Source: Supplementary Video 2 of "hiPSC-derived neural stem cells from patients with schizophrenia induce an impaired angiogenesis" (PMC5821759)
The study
The authors reprogram cells from three patients and three control subjects into human induced pluripotent stem cells, turn these into neural stem cells, and compare the two groups in their basic properties, their migration, the factors they secrete and the effect of their conditioned medium on blood-vessel formation.

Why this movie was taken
It is part of the basic description of the cells. Neural stem cells were grown as floating neurospheres under rotation, then seeded in 96-well plates coated with poly-ornithine and laminin. This is a representative patient neurosphere; a companion movie shows a control one. Imaging was on an Operetta high-content system, one image every 30 min for 48 h, from 24 to 72 h after plating. Single greyscale transmitted-light view, with no fluorescent marker visible; exact contrast mode, scale and the patient line shown are not stated. The assay measures neurosphere area and axonal migration area.

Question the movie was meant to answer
What do a patient-derived neurosphere and the area around it do over two days on this substrate, and how far does any axonal migration extend?

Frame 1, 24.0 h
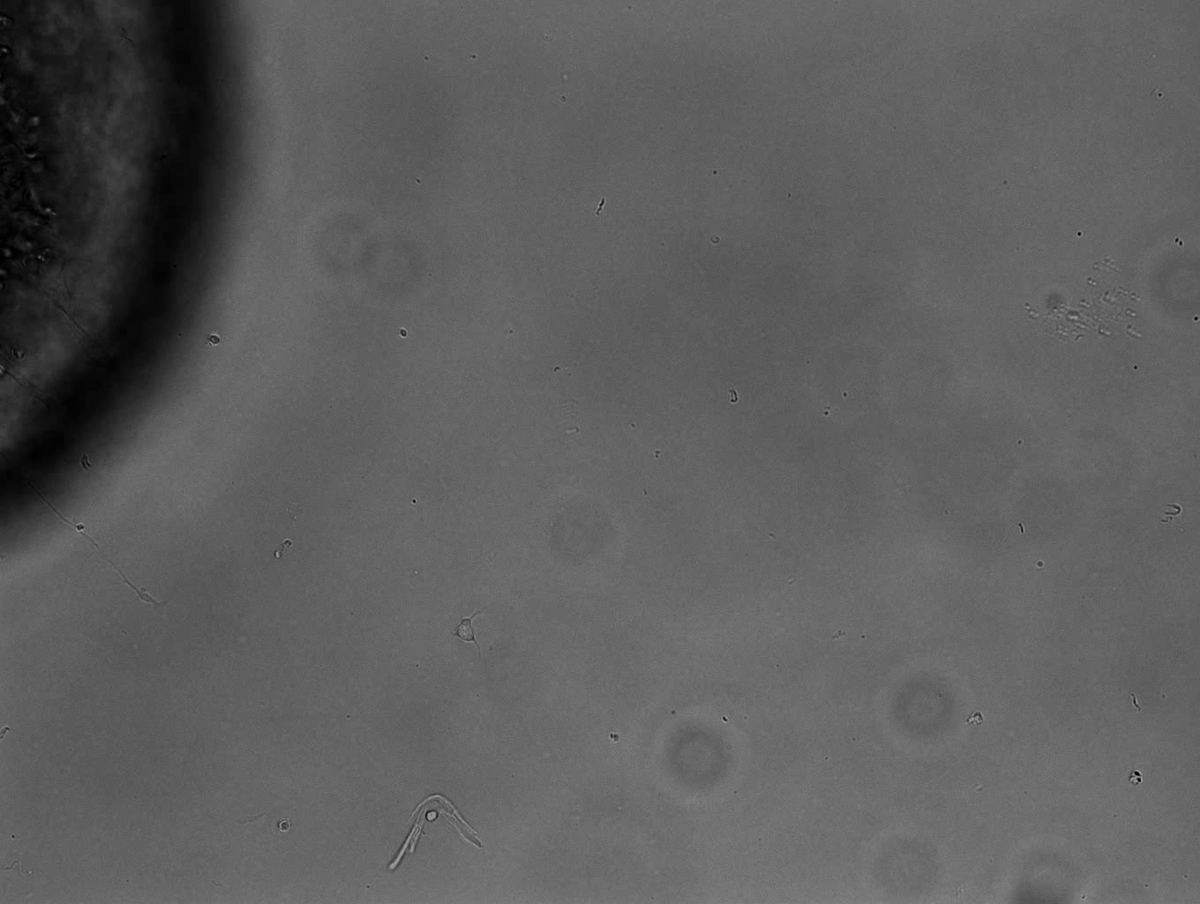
The neurosphere is a ball of neural stem cells and their progeny, held together by cell-cell adhesion while it floated and now settled on laminin over poly-ornithine. In such cultures, cells at the base grip laminin through integrins, and those turning neuronal send out neurites led by growth cones, where actin pushes the membrane forward and microtubules fill in behind. Cell bodies may follow, gliding along these processes or crawling on the laminin, so the sphere gradually flattens and spreads. The experiment asks how far a patient-derived sphere carries this outgrowth between 24 and 72 h.

At 24 h the sphere has attached and outgrowth has just begun. It is still thick and compact, as its smooth curved edge and broad dark rim show; the rim is probably light refracted by its steep side. One slender process has already crossed the margin onto open substrate, with a bead along its shaft and a widened, branched tip that is probably a growth cone. Shorter fibres run outward beneath the sphere's edge, so more may soon emerge. No sheet of migrating cells surrounds it, and the laminin beyond is nearly empty apart from one isolated cell with short processes. Without a marker, I cannot prove these fibres are axons rather than glial-like processes.

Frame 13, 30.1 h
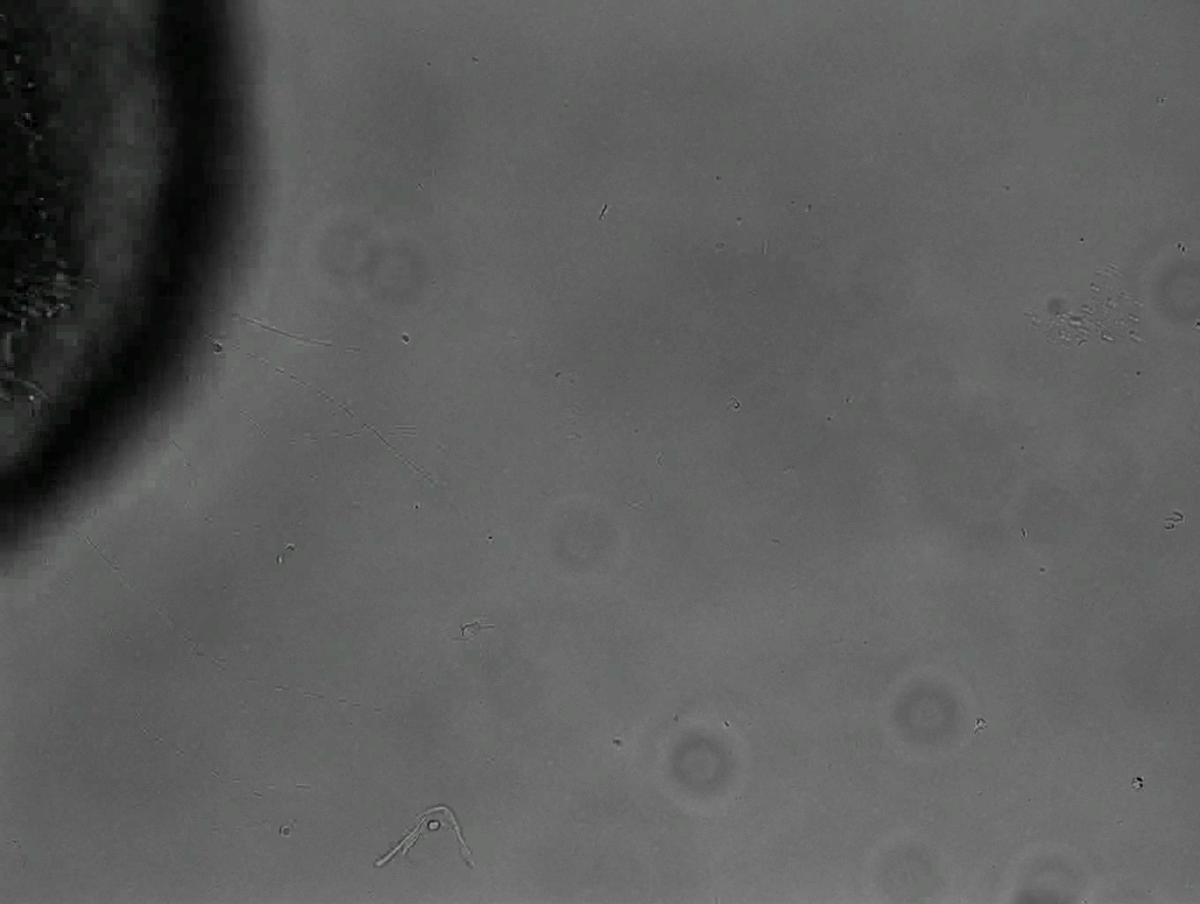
The neurosphere has moved from a single pioneer process to radial outgrowth from several points on its margin, while its body has hardly spread. A second fibre emerges by about 26 h, and more follow along the same flank. Two further up appear only around 29 h, and by 30 h one of these has advanced several widths of the isolated cell's body in about an hour. The original process has also lengthened well past its earlier tip. Laminin supports fast neurite growth in other cultures, so growth cones probably pull on it through integrins while microtubules extend behind. The staggered starts suggest that individual cells at the base begin at different times.

No cell bodies are visible along the fibres, so this is process extension without clear cell migration. The straight, thin, mostly unbranched shape favours axons over glial processes, but does not prove it. Video compression breaks up the faintest fibres, so gaps are not evidence of degeneration, and exact lengths are uncertain. The isolated cell has reshaped its processes without travelling.

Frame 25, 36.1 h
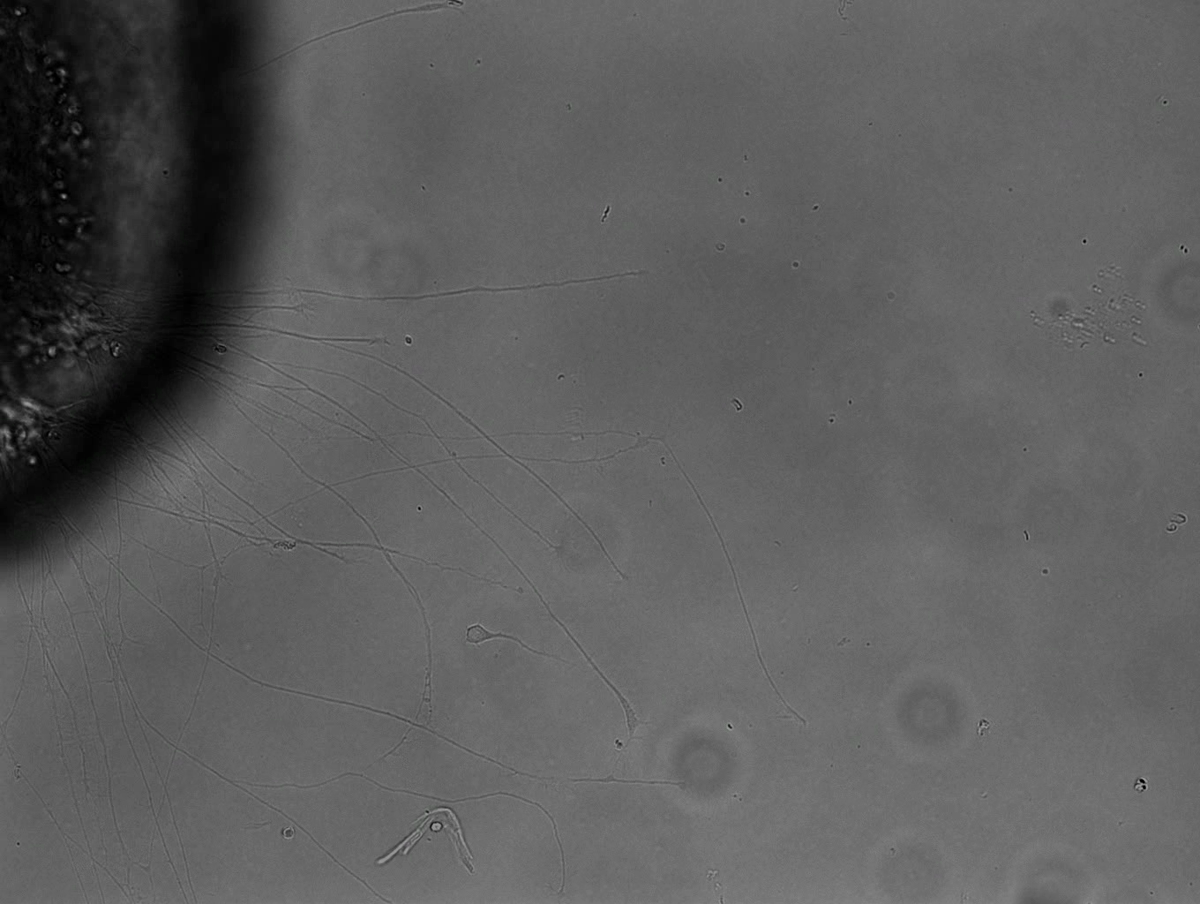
The neurosphere has entered its most productive phase so far: dozens of processes now fan out over the laminin, many launched from new sites, while its margin creeps out by only about one width of the isolated cell's body. The uppermost visible margin takes part: its first fibre emerges near 31 h behind a splayed growth cone and runs along the upper edge of the field by 36 h, with a swelling just behind its tip. Growth is intermittent and set by each tip. The long diagonal pioneer advanced quickly until about 33 h, then almost stopped, and its growth cone is now broad and splayed; in sensory neurons, paused cones enlarge as microtubules loop and actin builds up (PMC4529215). Another tip turned sharply between 33 and 34 h and kept growing, while a fibre that emerged near 32 h advanced rapidly before slowing. Some processes run together or meet, probably through adhesion between neurites, but contacts cannot be read as synapses.

Led by growth cones, these long fibres strengthen the neurite interpretation, though many now curve rather than run straight. The isolated cell has polarised: by 31–32 h one long process replaces its several short ones, and after about 34 h that process gains little. I see no clear cell-body migration: the small body on one fibre occupies the place of a particle present at 30 h.

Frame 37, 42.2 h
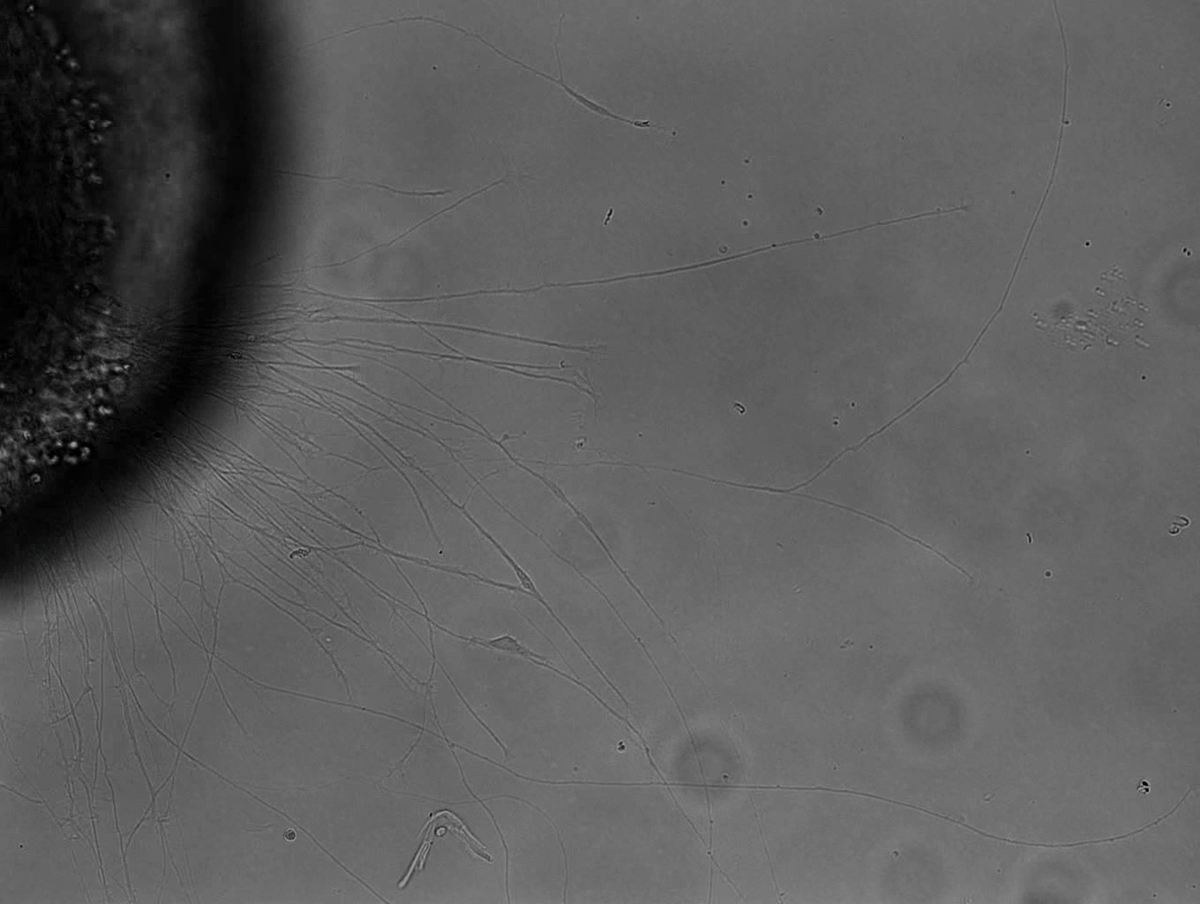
The neurosphere is recruiting more processes while established ones keep extending, turning its sparse fan into a dense, partly bundled arbor. New fibres join on the upper flank around 39–40 h, filling the gap below the single fibre that left the uppermost margin earlier. The lowest long fibre advances throughout and its tip reaches the far edge of the field by 42 h, so laminin still supports assembly and adhesion far from the sphere. The body's margin creeps outward by little more than one width of the isolated cell's body.

Outgrowth is also remodelled. The sharply turned fibre runs on to the field's edge by 38 h, then fades, while a new tip continues straight on from near its bend. A neurite also grows in from outside: its cone enters at the outer field near 38 h, advances toward the sphere and meets an outgoing fibre at 42 h. It may belong to another sphere or be one of this sphere's fibres that turned back.

The spindle-shaped swelling behind the uppermost fibre's tip moves outward with it and a third process sprouts from it: possibly a migrating cell body, or a large growth cone. I called the pioneer's broad tip a paused cone; by 39 h a similar swelling lies nearer the sphere, suggesting retraction or a mobile soma. The isolated cell rounds near 38 h, then elongates where sphere fibres now reach it.

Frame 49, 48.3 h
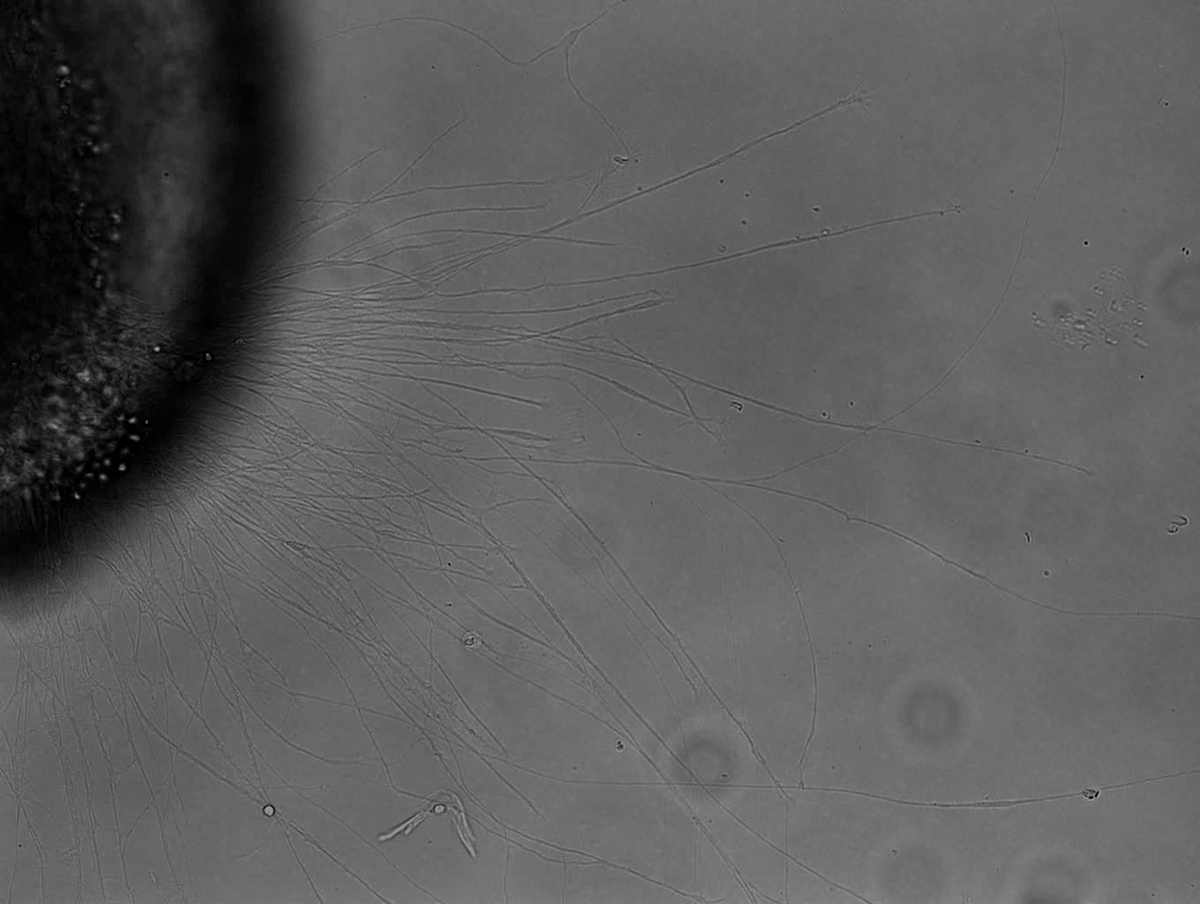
The neurosphere is still adding neurites faster than it spreads: processes on its outer and upper flanks thicken into a near-continuous brush, while its margin hardly moves. Growth remains set by each tip. From about 45 h, new upper-flank and central fibres advance quickly, yet the older straight fibre between them makes almost no net progress. Laminin is therefore not generally exhausted; local cone state or cytoskeletal supply probably differs. Tips running side by side suggest fasciculation, with followers using earlier neurites as guides.

Neurites also retract and pull. The lowest long fibre, already past the far edge, withdraws by at least a sixth of the field's width between about 45 and 46 h and loses its deep sag. A particle its tip had picked up comes back with it, so the neurite probably carried the load. The fibre regrows to the edge by 48 h, so this is not degeneration.

The pioneer's swelling thins into its shaft, as an enlarged cone or transient varicosity would. The upper one persists as a compact, three-armed body tethered to the sphere, so a displaced soma remains possible. The isolated cell probably dies: between 46.2 and 46.7 h it collapses into a round, granular body and leaves fragments where its process ran; division is not seen. No soma clearly leaves the sphere.

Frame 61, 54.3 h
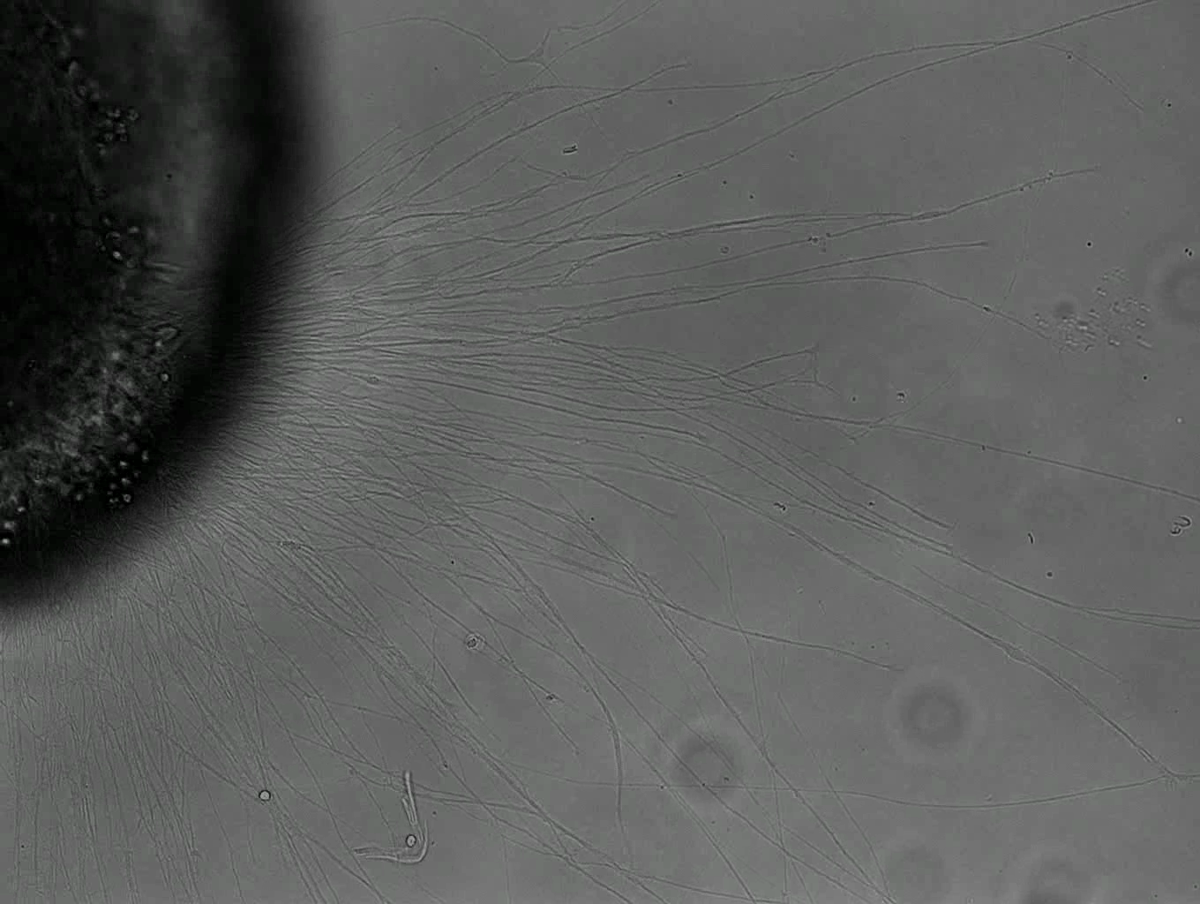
The neurosphere's outgrowth is consolidating into bundles while its leading tips still advance. Processes are denser and more parallel around the exposed flank, and several run together far from the body. Neurite adhesion probably draws them together, with earlier shafts guiding later ones.

Individual tips still set the pace. The leading upper neurite leaves the field by about 51 h, and a second fibre converges on its path by 53–54 h. Another tip turns off this path near 54 h and starts across the outer field, so guidance by older shafts is not obligatory. The straight fibre that had stalled holds until about 52 h, then advances again, so its cone had paused rather than failed. A lower fibre extends steadily from 51 h and reaches the old lowest fibre at 54 h; this is contact, not evidence of a synapse.

Pruning or displacement accompanies growth: the long curved fibre that had grown in from outside is mostly no longer visible, through retraction, detachment or loss of contrast.

The sphere margin advances by slightly less than one width of the isolated cell's body. The three-armed swelling above the upper flank stays compact as neighbouring neurites run past it. The isolated cell's round remnant does not recover, supporting death. Neurite extension thus remains far ahead of visible soma movement, though the dark rim could hide short movements.

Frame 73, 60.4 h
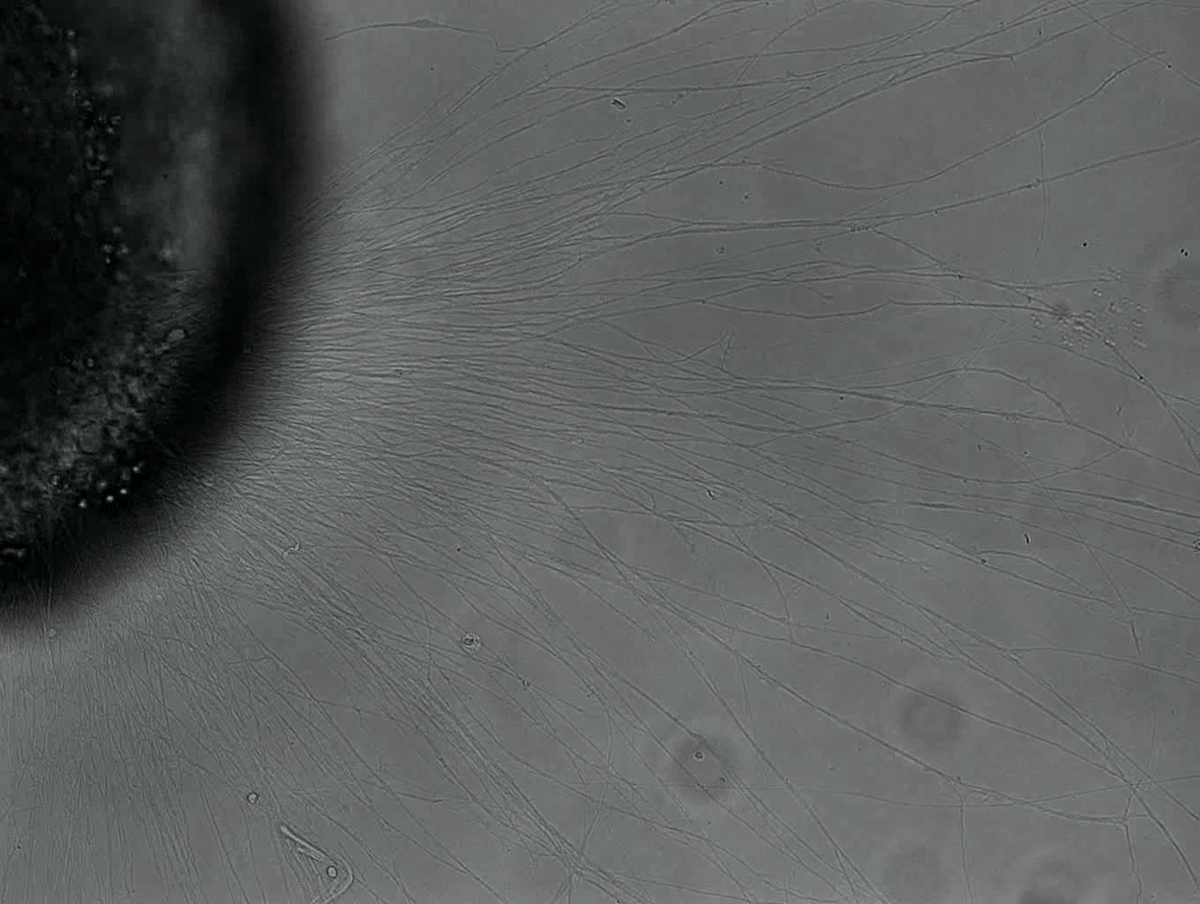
The neurosphere's arbor is now outgrowing the field: established neurites keep extending while later ones fill the gaps between them. Central tips running almost in parallel advance quickly from about 55 h and reach the far edge by about 58 h, and the upper neurite ahead of them also leaves by then. About a day and a half after outgrowth was first seen, growth cones still find usable laminin, and the full reach can no longer be measured here.

Far from the sphere, the radial pattern loosens. The tip that turned off the upper bundle grows across several radial neurites and reaches the central array by about 59 h before its fibre fades. Others curve, cross and join at branched nodes, probably because cones there meet other neurites as often as bare laminin. Near the sphere, adhesion and crowding keep them aligned. Remodelling continues: the hooked lower fibre fades by about 57 h, through retraction or displacement.

The three-armed swelling above the upper flank becomes spindle-shaped and moves back toward the sphere along its own trailing process, by about a tenth of the field's width between 55 and 57 h, then stops. A mobile bipolar soma would do this; so would a cone or varicosity pulled back under tension. Elsewhere the margin and nearby bodies hardly move, so extension still far outpaces cell migration.

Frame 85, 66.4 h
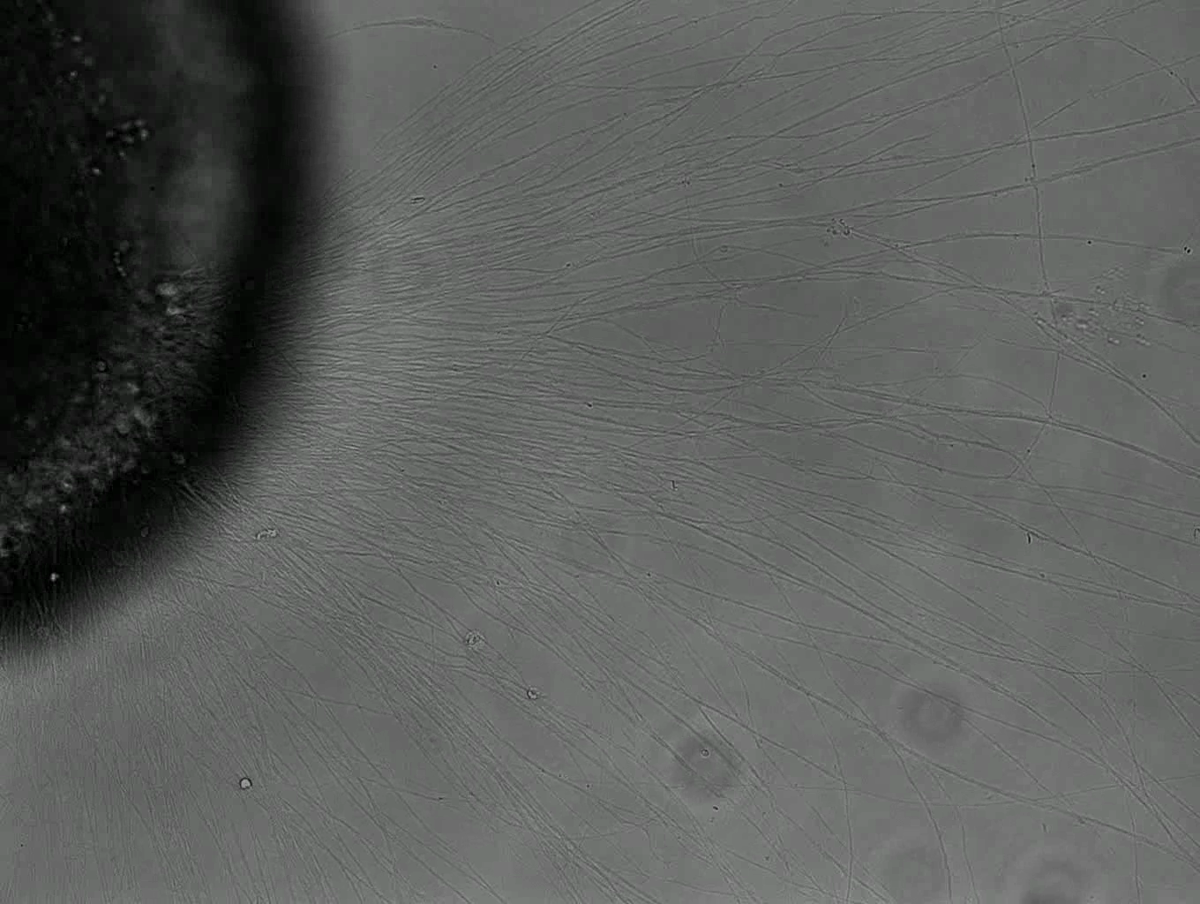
The neurosphere's arbor is now mainly filling in and rearranging, because its longest neurites already run beyond the view. Upper-flank fibres become more numerous and nearly parallel, while several curved paths and angular junctions in the outer field disappear or straighten. Adhesion zips shafts together and tension straightens them; in olfactory cultures the two compete, and tension alone favours unzippering (PMC5478281). Retraction and replacement by new fibres would look similar.

One fibre cuts across the radial array far from the sphere. Its tip can be seen growing: from about 61 h it turns out of the central array, climbs over neighbouring neurites, and by 66 h forms a long, clear line up to the upper bundle. It is therefore probably a turned neurite, partly following the faint track of an earlier crossing fibre; its crossings are not evidence of synapses.

The swelling above the upper flank keeps its bipolar shape and only rocks slightly along its process, so soma and varicosity remain open. The margin creeps outward slightly, probably through flattening. Just inside it, an oval body becomes visible by about 61 h, and a process running along the margin beside it by 64 h: probably a cell at the sphere's edge. Shifting bright granules in the rim cannot be read as migration, so soma dispersal remains unproven.

